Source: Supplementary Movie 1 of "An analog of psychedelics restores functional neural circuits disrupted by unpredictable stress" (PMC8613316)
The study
The authors expose mice to 7 days of unpredictable mild stress, give some a single dose of TBG afterwards, and examine behaviour, dendritic spines and cortical activity.

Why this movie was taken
It is an example of wide-field calcium imaging with simultaneous behaviour recording. An awake, head-fixed C57BL/6J mouse can run or rest on a rotating disk; its treatment group is not stated. Barrel cortex neurons express GCaMP6f (virus, synapsin promoter), viewed through a round cranial window about 2 mm across. Top left: infrared view of the mouse; the red box appears to mark the whisker-pad region, enlarged in the inset. Top right: window, dF/F0 in colour (blue low, red high; bar -2 to 4). Bottom left: whisking magnitude from optic flow (pixels). Bottom right: average dF/F0 (percent). Traces span -10 to 10 s; the red bar at 0 appears to mark the current frame. Imaging 10 frames/s, behaviour camera 30 frames/s; no running clock or scale bar is visible.

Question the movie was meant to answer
How does calcium activity across the window vary in space and time, and what relation, if any, does it have to whisker movement?

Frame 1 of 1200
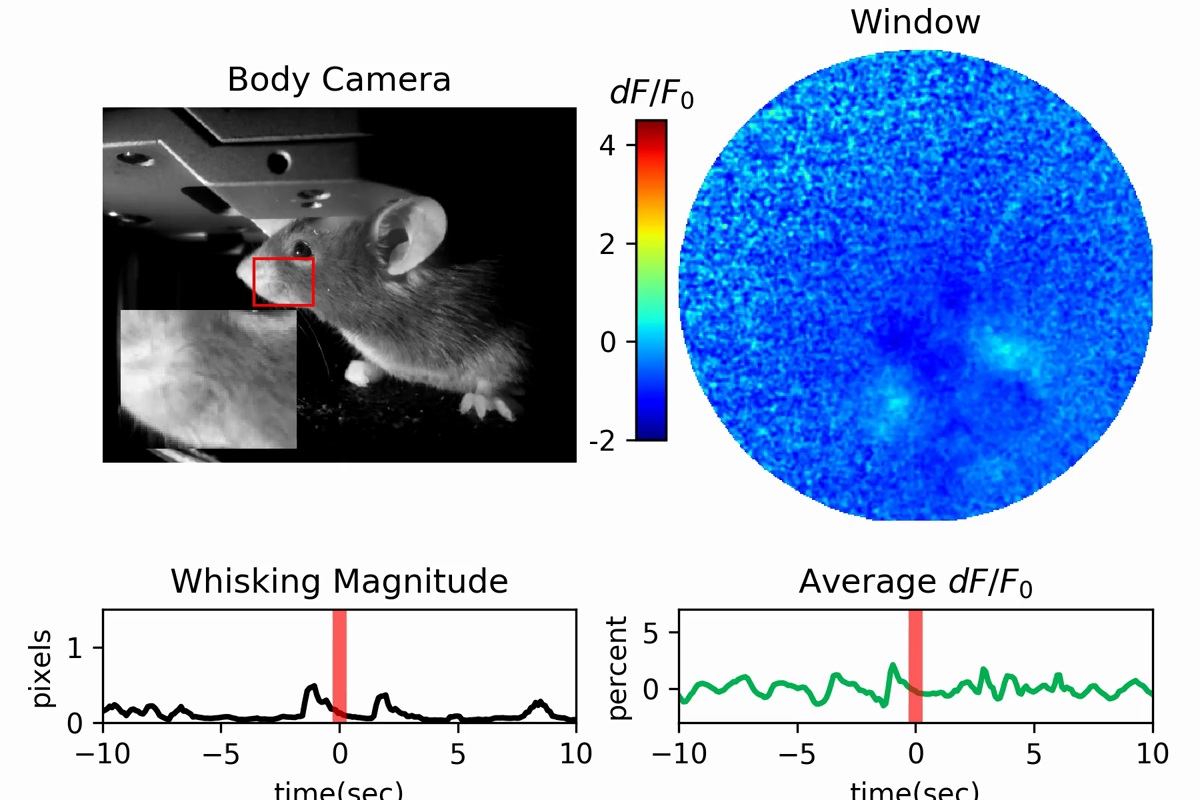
The whisker system links a moving sensor to a cortical map. Whisker deflection excites trigeminal afferents, and brainstem and thalamus relay their signals to barrel cortex, where neighbouring columns represent different whiskers. Whisking itself also engages this cortex, in other work mainly through whisker thalamus and secondary somatosensory cortex rather than motor cortex (PMC10860602), and through arousal-related neuromodulation. Here synapsin-driven GCaMP6f reports calcium entry that accompanies spiking and synaptic activity, pooled over many cell bodies and their neuropil, so single neurons are not resolved. The movie tests whether this population activity follows the mouse's own whisker movements, and whether it is local or shared across the window.

At this moment the mouse is in a quiet interval, with whisking magnitude falling to near baseline after a small bout about 1 s earlier. Average dF/F0 is also near zero, having peaked at about 2% around that bout. Cortical activity is nevertheless uneven: two patches, and a fainter third, are modestly raised beside areas below baseline, probably reflecting local groups of active neurons, although uneven GCaMP6f expression could shape this pattern. The grainier remainder probably carries weaker signal. Coupling already looks loose, because calcium also rose near -3.5 s without a clear whisking bout, so internally generated activity or unmeasured movement may contribute.

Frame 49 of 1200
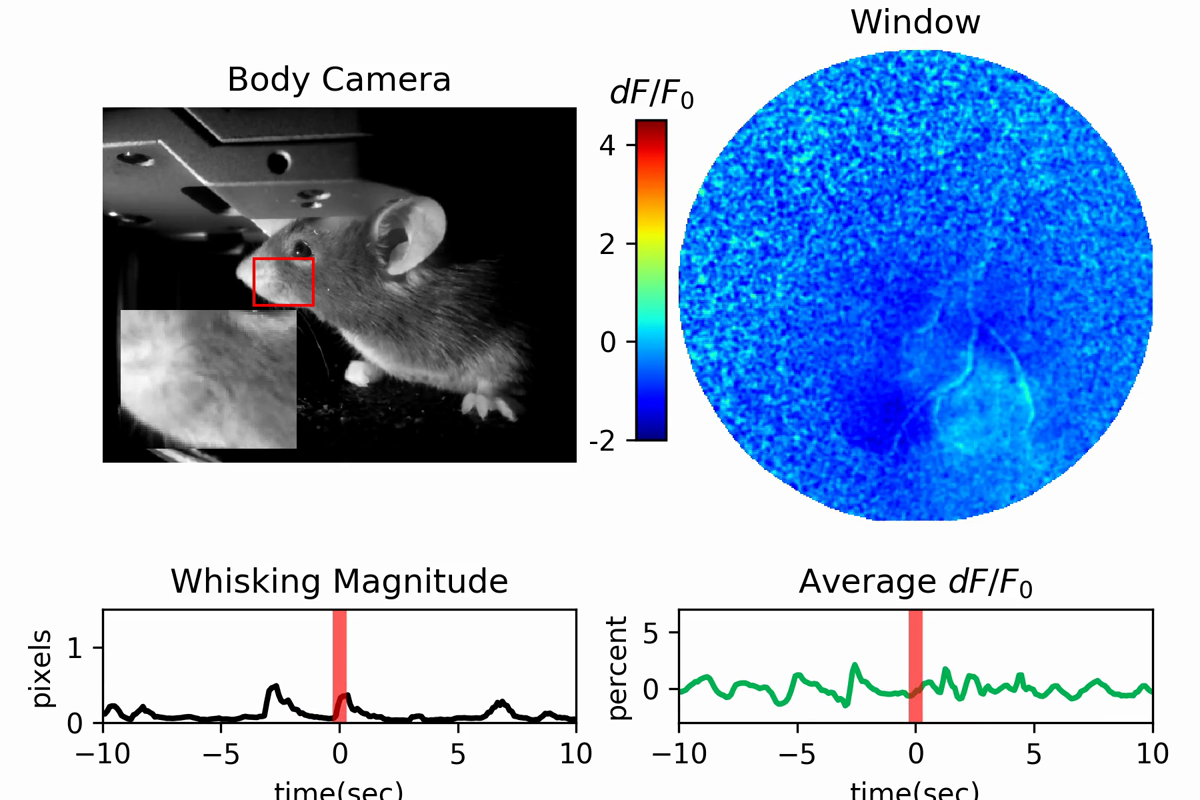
Local groups of barrel cortex neurons activate and quiet down while the whiskers are still. Over about 1.6 s, the first patches fade within roughly 0.3 s. A new focus then brightens on one side of the expressing area (the side flank), peaks near 0.9 s around a spot under 0.1 mm, and spreads into a broader, weaker patch toward the centre and lower edge. This turnover supports changing activity over fixed expression differences, though expression may still limit where signal is visible. Because the focus rises while the whisker pad is almost motionless, feedback from a new bout cannot have started it; recurrent cortical or thalamocortical drive, or unmeasured movement, probably did.

The plotted whisking trace is starting to climb, but it is smoothed over several tenths of a second and runs ahead of the whisker pad, which has not yet visibly moved. Average dF/F0 is just turning up from slightly below zero, so the local event barely moved the window mean. Branching blood vessels now stand out brightly. They contain no GCaMP6f, so signal along them is not clearly neuronal; dimming of the tissue around them, slight brain motion or changing blood absorption could each outline them.

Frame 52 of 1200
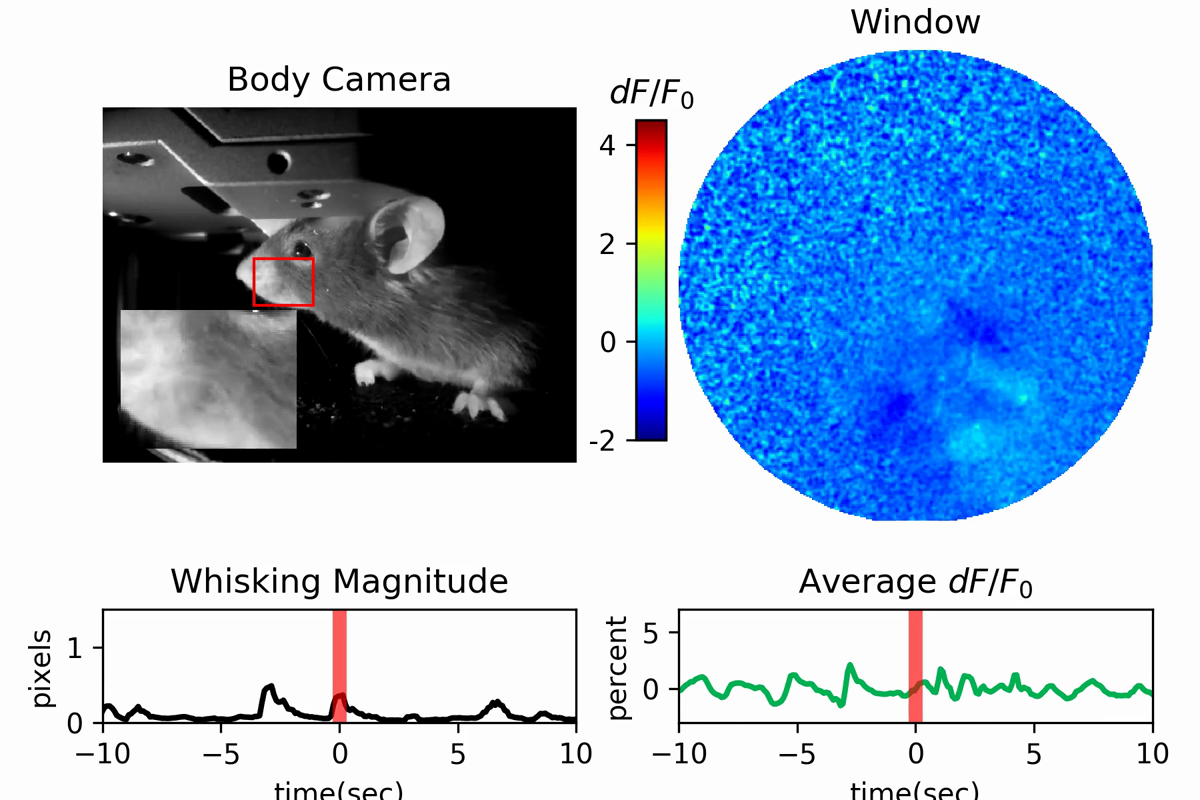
The mouse is now whisking as part of a wider body movement, while cortical activity contracts to smaller groups of neurons. The whisker pad, trunk and a forepaw all began to move only about 0.1 s ago, so posture, arousal and touch signals could reach cortex together with whisker feedback. In other work, brief whisking bouts likewise come with whole-body twitches and pupil dilation (PMC13326863). Within roughly 0.1 s, the broad patch breaks into two compact foci, each about 0.2 mm wide, comparable to the roughly 0.3 mm spacing of mouse barrel columns (PMC1914403). Inputs to particular columns, or local inhibition trimming the spread, could produce this, but the map of barrels is not shown.

Average dF/F0 has only just returned to zero, too soon after movement onset to tell whether the bout will recruit the wider window. The vessel outlines have largely vanished, too fast for a typical blood-volume change. Brain motion with the jerk, or brightening of the tissue around the vessels, is likelier, and motion may also distort the focus beside one former vessel.

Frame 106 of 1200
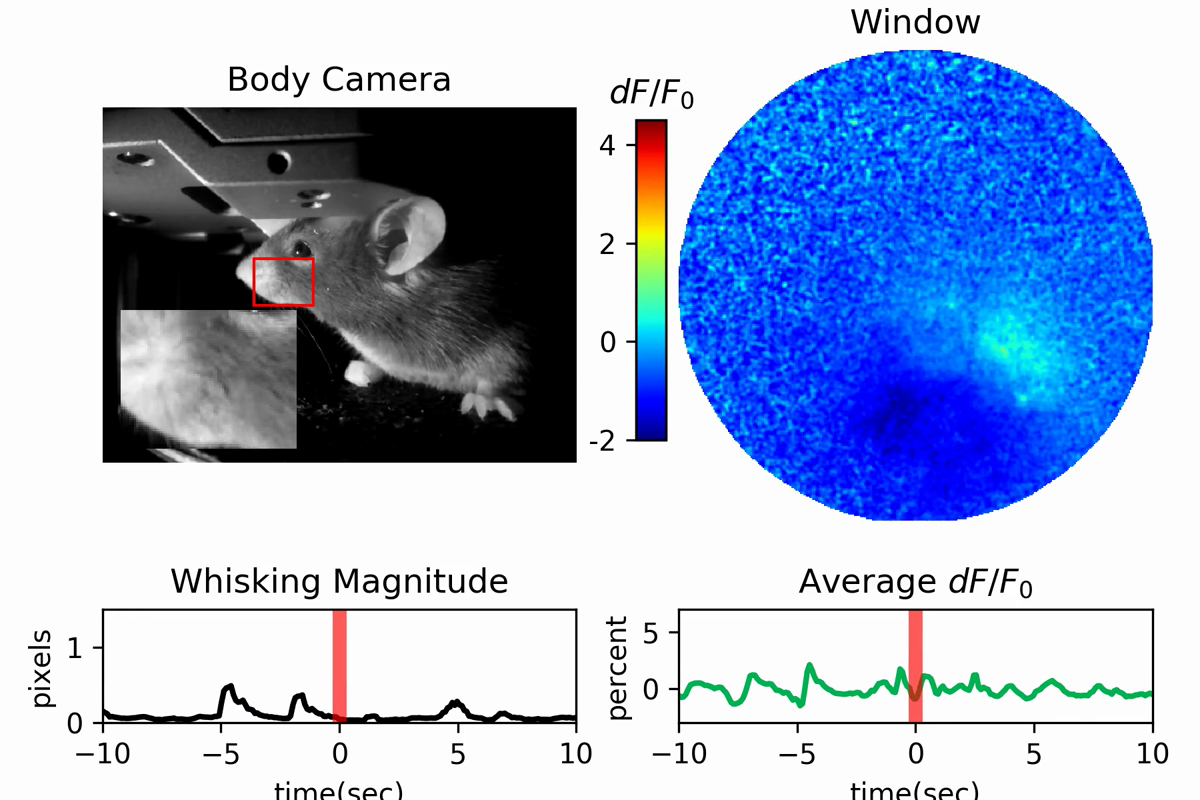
Barrel cortex neurons answer the movement with a modest rise, then keep switching between local active groups after it ends. Within about 0.4 s of movement onset a central group brightens and average dF/F0 reaches about 0.5%, with a delay similar to that of the previous bout. The forepaw settles within about 0.3 s of the whisking peak and whisking decays to baseline. The mean nevertheless dips, peaks higher, near 1.6%, just over 1 s after the bout, and then falls to about -0.8%. The larger, later peak weakens a simple readout of ongoing whisker movement, although lingering arousal or a delayed effect of the bout could contribute.

The active site also moves. Activity first rises in the central group, then in one at the window's lower edge, which flares again at the later peak. In the last 0.3 s that edge group drops below its usual level while its neighbour on the side flank, previously low, becomes the strongest. Alternating recurrent excitation and local inhibition, or shifting thalamic input, could cause this reversal; it is probably too quick for blood-volume change alone. Because one group is active close to a trough of the window mean, the mean conceals opposing local changes.

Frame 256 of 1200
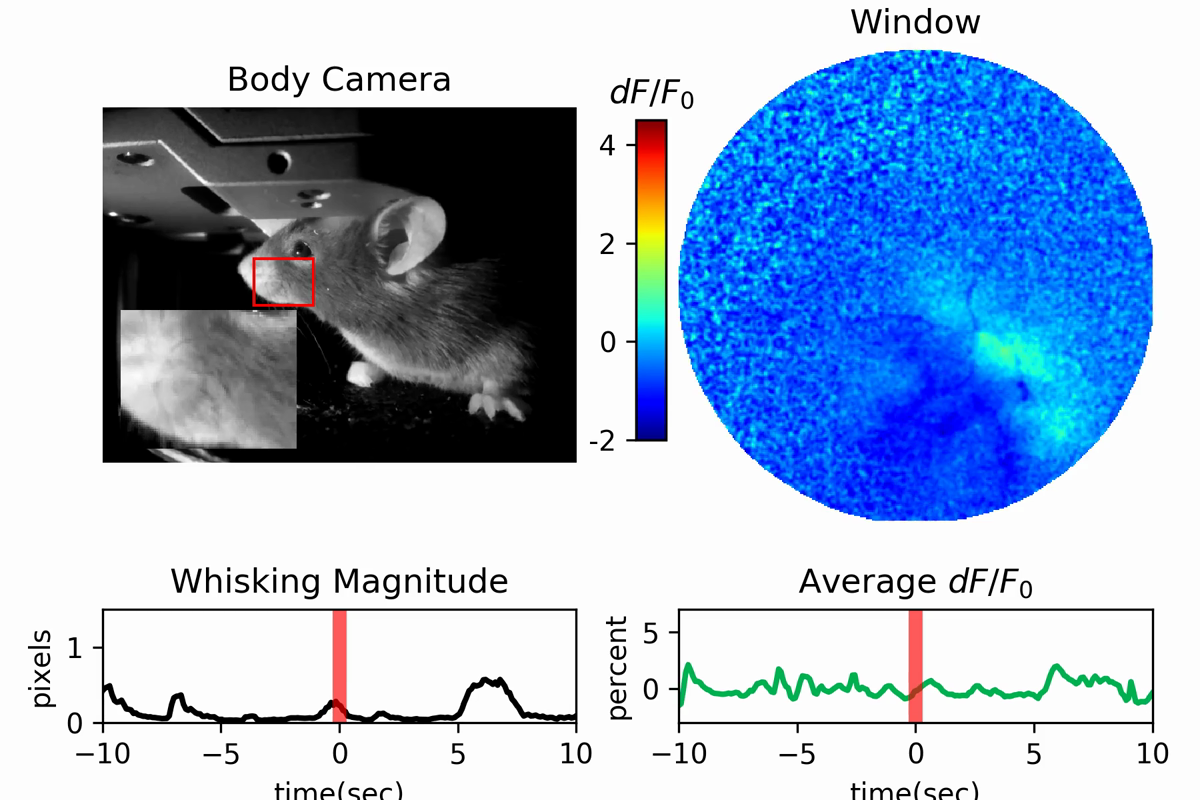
Barrel cortex neurons produce three local events here while the whiskers are almost still, then return to a familiar pattern during a small bout. Within about 0.4 s, activity moves from the side flank to a broad central region and lifts the window mean to about 1.1%. A group on the opposite flank is then active from about 1 to 2 s. At about 2.4 s a band running from the lower edge toward the side flank reaches about 1.5 on the map, while the upper side flank next to it falls well below its usual level, reversing the earlier arrangement. The mean again peaks near 1% with whisking flat. Posture is almost unchanged apart from one slight twitch near 1.3 s, which favours internally generated or thalamocortical drive, though hidden arousal changes remain possible.

Activity then wanes to a weak patch between the centre and the opposite flank before whisking resumes. Now, just past the bout's peak, the side group is active again and the lower region is low, much as it was 5 s ago without whisking. The same circuit pattern therefore appears in both states, so whisking is not required for it. The mean is only starting to rise. Vessel outlines have returned, so brain motion or blood absorption may be shaping the edges of these foci.

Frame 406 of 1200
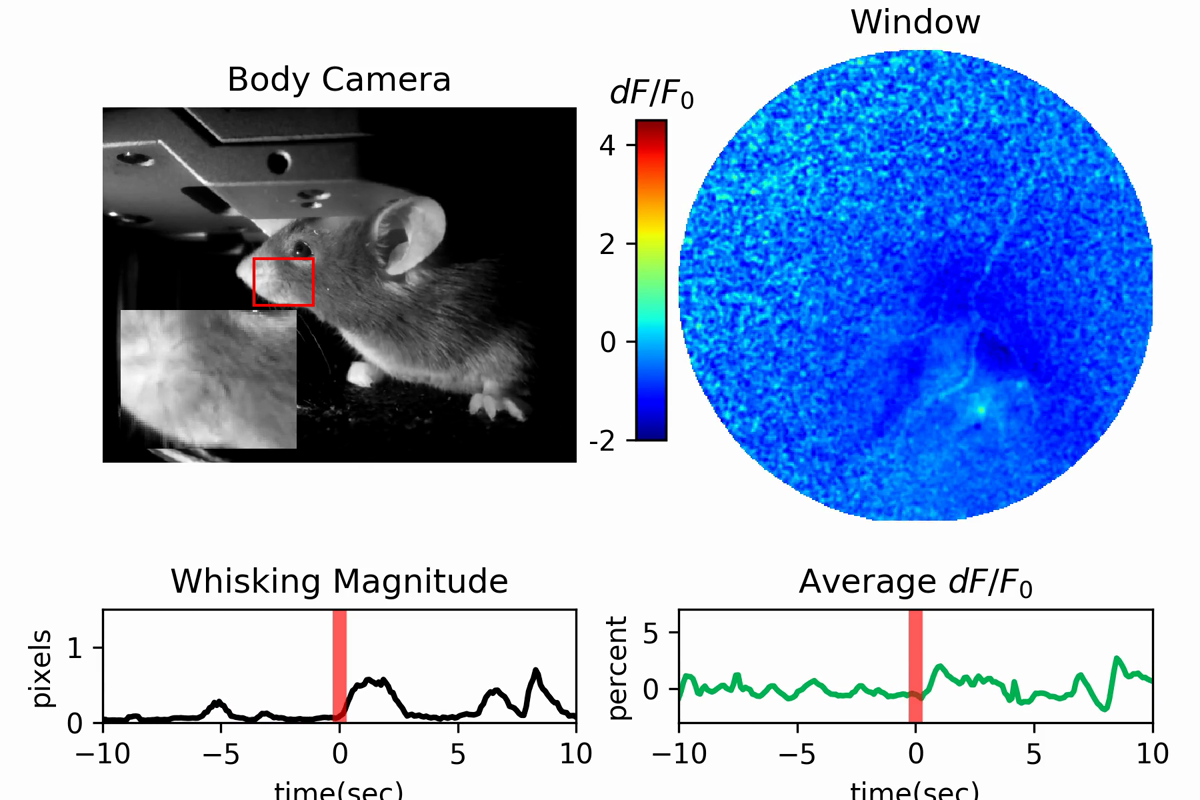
Barrel cortex neurons keep passing activity between local groups through about 5 s of near stillness, then fall to a low level. After the last small bout, activity shifts from the side group to a broad central region as the mean peaks near 0.7%. The side group recurs weakly about 2 s in, near a slight whisker twitch. With the whiskers then almost still, two central groups rise. Within about 0.8 s they drop and a group at the lower edge near the side flank takes over, again suggesting recurrent or thalamocortical drive.

A much smaller spot on the side flank, about 0.06 to 0.08 mm across, brightens repeatedly at one site and is for a time the strongest signal in the window; a similar one nearby is bright now. Both are smaller than a barrel column, so they may be a few strongly expressing superficial neurons. The first stays bright for several tenths of a second, which argues against a flicker, although visible vessel edges make a motion contribution possible.

The mean is now slightly below zero, and the groups that led earlier are quiet. The plotted whisking trace has begun to rise, but the whisker pad itself is still motionless, so this low level belongs to rest rather than to the start of movement.

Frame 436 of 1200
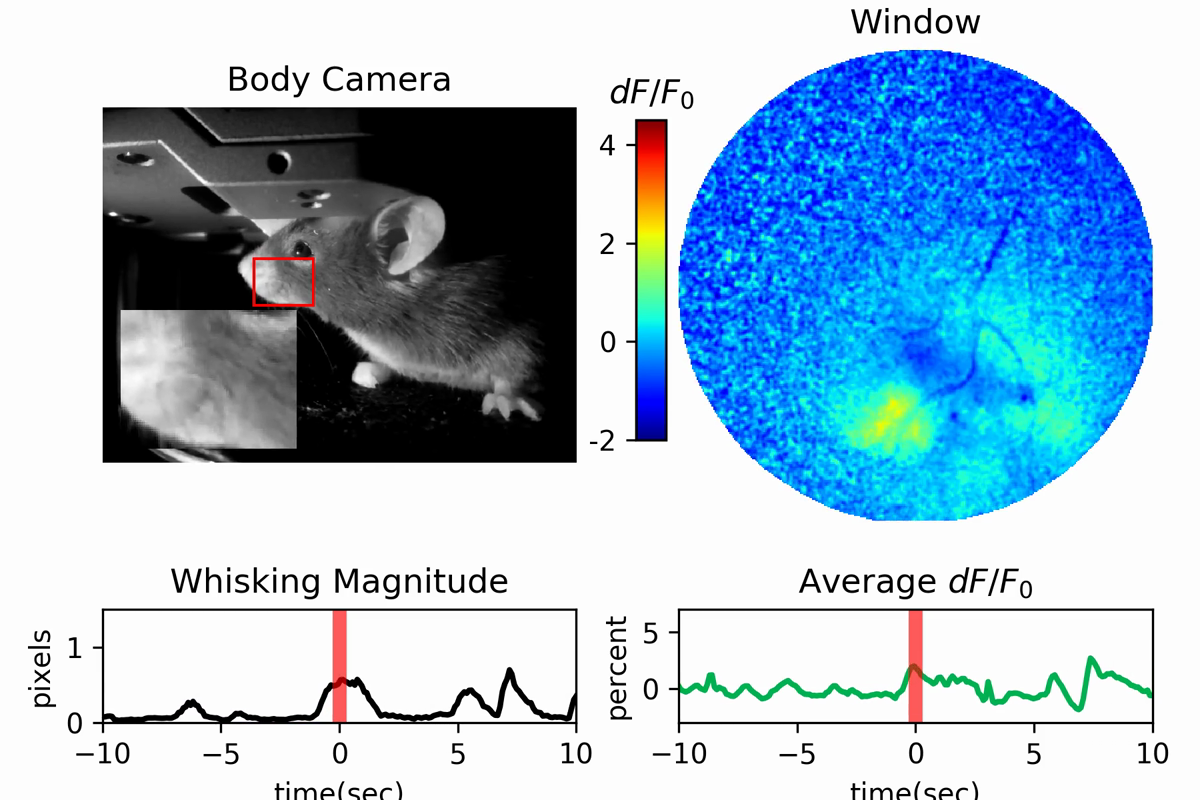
Barrel cortex neurons are recruited in sequence as whisking and body movement begin, giving the movie's clearest pairing so far of a bout and a rise in the window mean. A band on the side flank lights up within the same tenth of a second as the first whisker-pad movement, about 0.2 s into the interval, while the opposite flank falls further below its usual level. The trunk and paws start to shift about 0.2 s later. Over the next 0.3 to 0.7 s the band weakens, the lower-edge group joins in, and the once-suppressed opposite flank becomes the strongest site, near 2. Whisker feedback through thalamus, arousal or body-movement signals probably start this, with recurrent excitation and local inhibition shaping the order. Imaging at 10 frames/s cannot tell whether cortex or whiskers led.

The mean peaks now, near 2%, with whisking at its plateau, about 0.7 s after movement began.

The vessels have turned from bright to dark as surrounding tissue brightened; since they contain no GCaMP6f, neuronal signal around them may contribute to this contrast, alongside motion or blood absorption.

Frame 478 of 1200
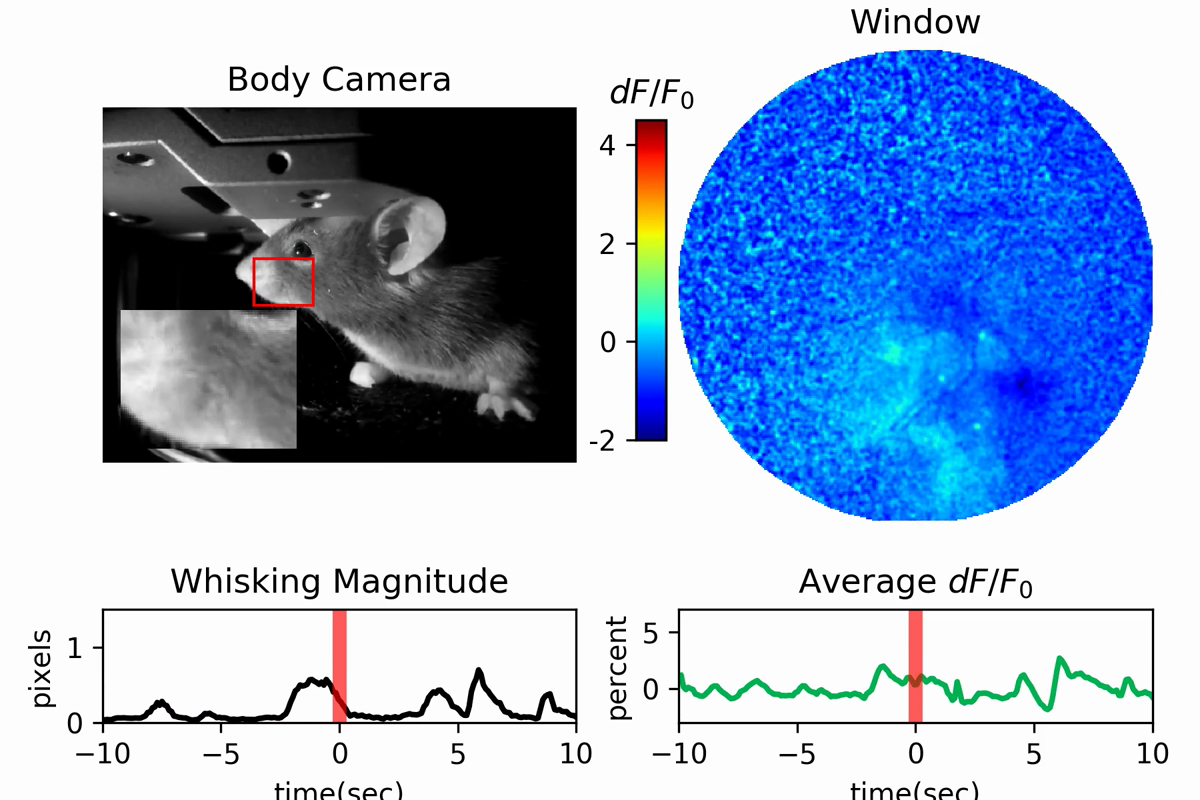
Barrel cortex neurons hold one local group active through the whisking plateau, then pass activity on as whisking slows. Over about 1.4 s, the opposite-flank group that had just become strongest stays near 2 for roughly 0.7 s, while the side flank fades and tissue between this group and the centre falls well below its usual level. Local inhibition around a strongly driven group could produce that contrast. The group weakens at about the time whisking starts to drop, and the lower-edge group briefly becomes the strongest before it too wanes. The mouse keeps shifting its trunk and paws throughout, most strongly about 0.8 s in, so whisker feedback, touch or arousal could each sustain the group; a single bout cannot separate these from a self-limiting circuit sequence.

The mean falls from 2% within about 0.8 s but then holds between about 0.5 and 1% even as whisking declines, so an initial peak is followed by a weaker sustained response. The side flank is now below its usual level, while tiny spots stand out as the broader signal fades, consistent with a few strongly expressing neurons.

